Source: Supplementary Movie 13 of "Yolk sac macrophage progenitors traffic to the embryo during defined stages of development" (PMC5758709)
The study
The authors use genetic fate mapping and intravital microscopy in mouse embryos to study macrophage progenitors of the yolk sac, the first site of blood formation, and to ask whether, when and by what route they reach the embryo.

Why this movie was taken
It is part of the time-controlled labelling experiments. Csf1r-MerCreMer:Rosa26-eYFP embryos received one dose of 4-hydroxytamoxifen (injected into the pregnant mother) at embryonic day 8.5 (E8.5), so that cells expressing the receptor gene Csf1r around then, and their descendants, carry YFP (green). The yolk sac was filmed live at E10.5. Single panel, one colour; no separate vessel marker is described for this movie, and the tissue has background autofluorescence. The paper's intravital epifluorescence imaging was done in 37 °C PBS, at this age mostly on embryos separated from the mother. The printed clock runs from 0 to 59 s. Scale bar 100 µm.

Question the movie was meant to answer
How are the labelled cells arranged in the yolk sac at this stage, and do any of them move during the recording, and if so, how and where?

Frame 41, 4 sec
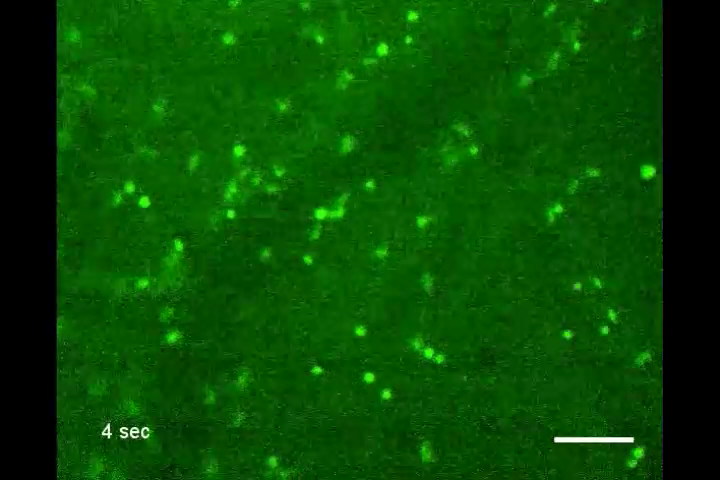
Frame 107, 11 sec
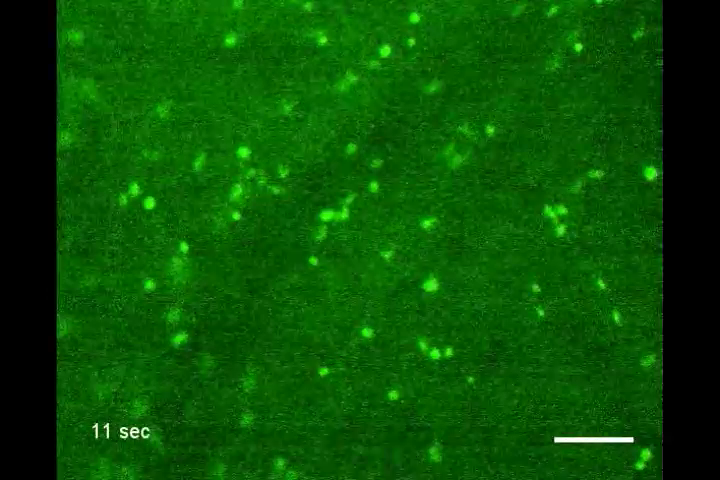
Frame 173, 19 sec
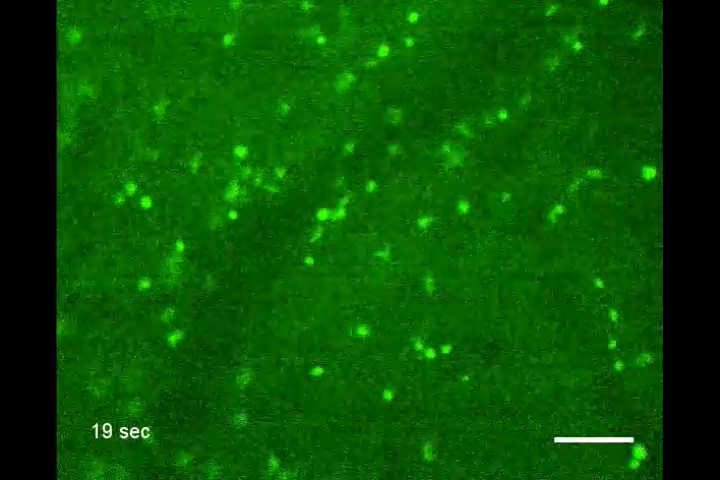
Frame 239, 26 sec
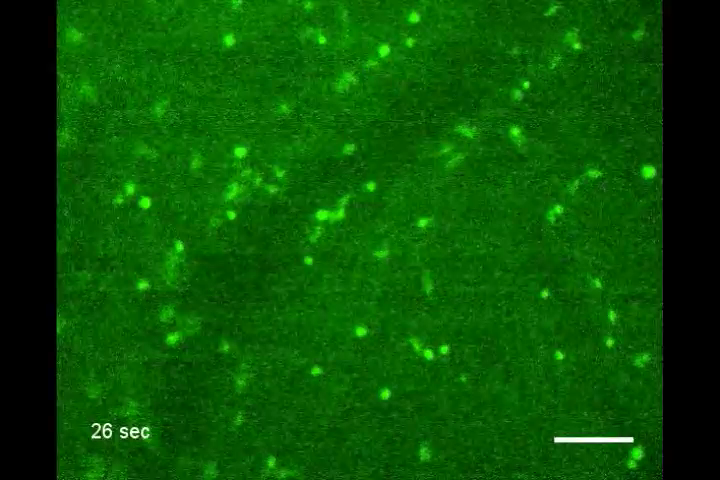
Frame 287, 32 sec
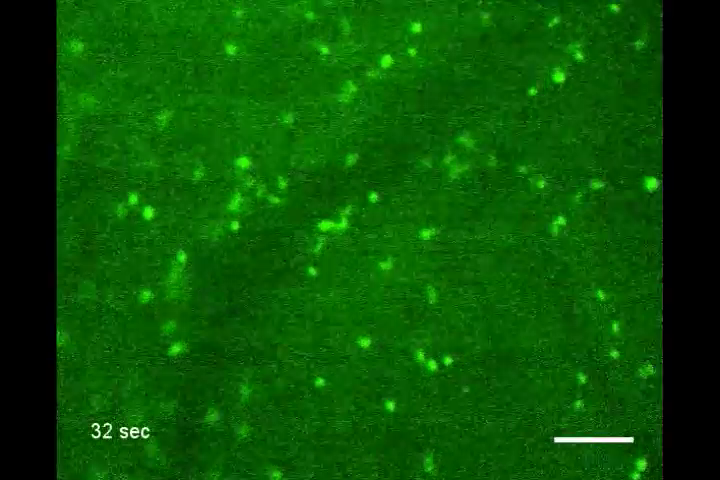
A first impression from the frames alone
A labelled cell nearly at rest beside the ring-like group sets off, creeps along the band margin, then stops again in line with retained cells. Seen: for the first 3-4 s the cell moves only a few micrometres relative to nearby retained cells. It then advances at about 5 µm/s, slows, and halts at about 26 s. It keeps its place to 59 s while faster cells pass and another slow cell overtakes it. One cell thus shows near-rest, creep and arrest in under a minute, and it ends among cells that would otherwise be called resident. Inference: this could be reversible wall adhesion, with rolling and then firm arrest, in the slow layer at the edge of a larger vessel. Fast cells in the band move roughly a hundred times faster, which suits wall contact better than free flow. A cell squeezing down a narrow side capillary until it plugs would look similar.

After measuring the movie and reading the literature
One labelled cell starts, creeps, then nearly stops
In one film of a live mouse yolk sac, a single labelled cell sits almost still for about 3 seconds, creeps about 125 µm in the direction of blood flow at 3-7 µm/s, and then stays almost in place for the last half minute while other cells stream past nearby at roughly 380 µm/s.

What cannot be settled comes first. Whether this cell touches a vessel wall needs a wall or plasma label, and the movie has one colour. The best stand-in, where fast cells run relative to the cell's lane, leaned slightly against the first reader's idea: after 33 s fast cells are common 12-30 µm inside the lane but nearly absent within 6 µm of it. The background does not place the lane clearly in the dark band either.

The movement itself is real. After registration the cell is one continuous spot. It rests until about 2.5 s, advances at 3-5 µm/s, slows to under 3 µm/s, speeds up to about 6.5 µm/s from 18 to 27 s, brakes, and from 33 s moves no faster than four retained cells, 0.2-0.6 µm/s. Net path is 126 µm. Of three slow movers tracked in this film, only this one shows the whole sequence; one crosses without stopping at 12-25 µm/s in a neighbouring lane, and one only slows down.

Free cells move to the upper right at about 380 µm/s (360-455; 0 of 500 shuffles matched the peak). The focal cell goes the same way, 60-130 times slower, and fast traffic does not fall when it stops. Passive transport, not crawling, is therefore the reasonable inference, with a local brake. Reversible wall contact (about 50%) and slow passage with plugging in a narrow side vessel (about 43%) are close to equal. Selectins and integrins are untested.

The behaviour is known in kind. In Movie 1 a cell rests about 9-10 s, creeps and is carried off; in Movie 2 the arrowed cell holds for about 40 s and then leaves. None of the five movies opened shows the full sequence. The paper reports rolling at a mean of 25 µm/s and occasional temporary re-adhesion of unknown meaning, and plots rolling Csf1r-Cre cells at E9.5. Its figure for this mouse has no such plot. A yolk sac guide reports rolling and adherent neutrophils and says surgery alone produces some, a caution for dissected embryos.

The label also marks red-cell lineage: 15.4% of Ter119+ fetal liver cells at E12.5 are YFP+, so the cell's identity is not established.

What is left as new is one timed rest-creep-near-stop trace of one pulse-labelled cell: useful as a caution against calling every still cell resident, too little to claim a mechanism or a class of cells.

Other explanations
1. Slow passage and plugging in a narrow, poorly perfused side vessel (about 43%). For: the traffic gap and bright ridge just named; no other cell creeps along the focal lane in 59 s; the overtaking cell runs in a separate winding single-file lane alongside; the lower cell also slows to a stop. Against: a few fast spots fall within a few µm of the lane, though blur or depth overlap could place them there.
2. Active crawling (about 3%). Against: 3-7 µm/s is far above usual leukocyte crawling (established knowledge) and the direction matches flow.
3. Drift, focus, splices or a relay of cells (under 2%). Against: retained cells stay put; continuous track.
4. A general change of flow as the whole cause (under 3%). Against: fast-cell speed by thirds (371, 425, 317 µm/s, coarse peaks) and counts show no fall at the stop. The last third is lowest, but its start at 40 s is well after the stop. A local flow change is not excluded and belongs to rival 1.

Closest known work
Nearest, opened: PMC5758709 (source). Same: tissue, age, rolling, temporary re-adhesion. Differs: Cx3cr1-GFP or constitutive Csf1r-Cre; one speed per rolling cell. Left as new: one timed rest-creep-near-stop trace of one E8.5 pulse-labelled cell.
PMC7858264 (opened, passages): yolk sac intravital guide; some rolling and adherent neutrophils without added stimulus, increasing with age; says surgery alone causes some. Differs: neutrophils.
PMC3713423 (Sperandio 2013): tried, not in the open collection, not read.
PMC5078115: not opened, search result only; review of fetal leukocyte recruitment.

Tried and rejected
Relay of cells: rejected by the unbroken track. Drift: rejected by retained-cell controls. Movement against the flow: rejected by displacement peak with shuffle and bootstrap. Global flow drop: not seen, with coarse resolution. Traffic and background across the lane: inconclusive, leaning slightly away from the large-vessel wall. Overtaking cell as same-lane comparison: rejected, separate lane. Movie 2 kymograph: unusable because of panning and focus change; judged from frames.

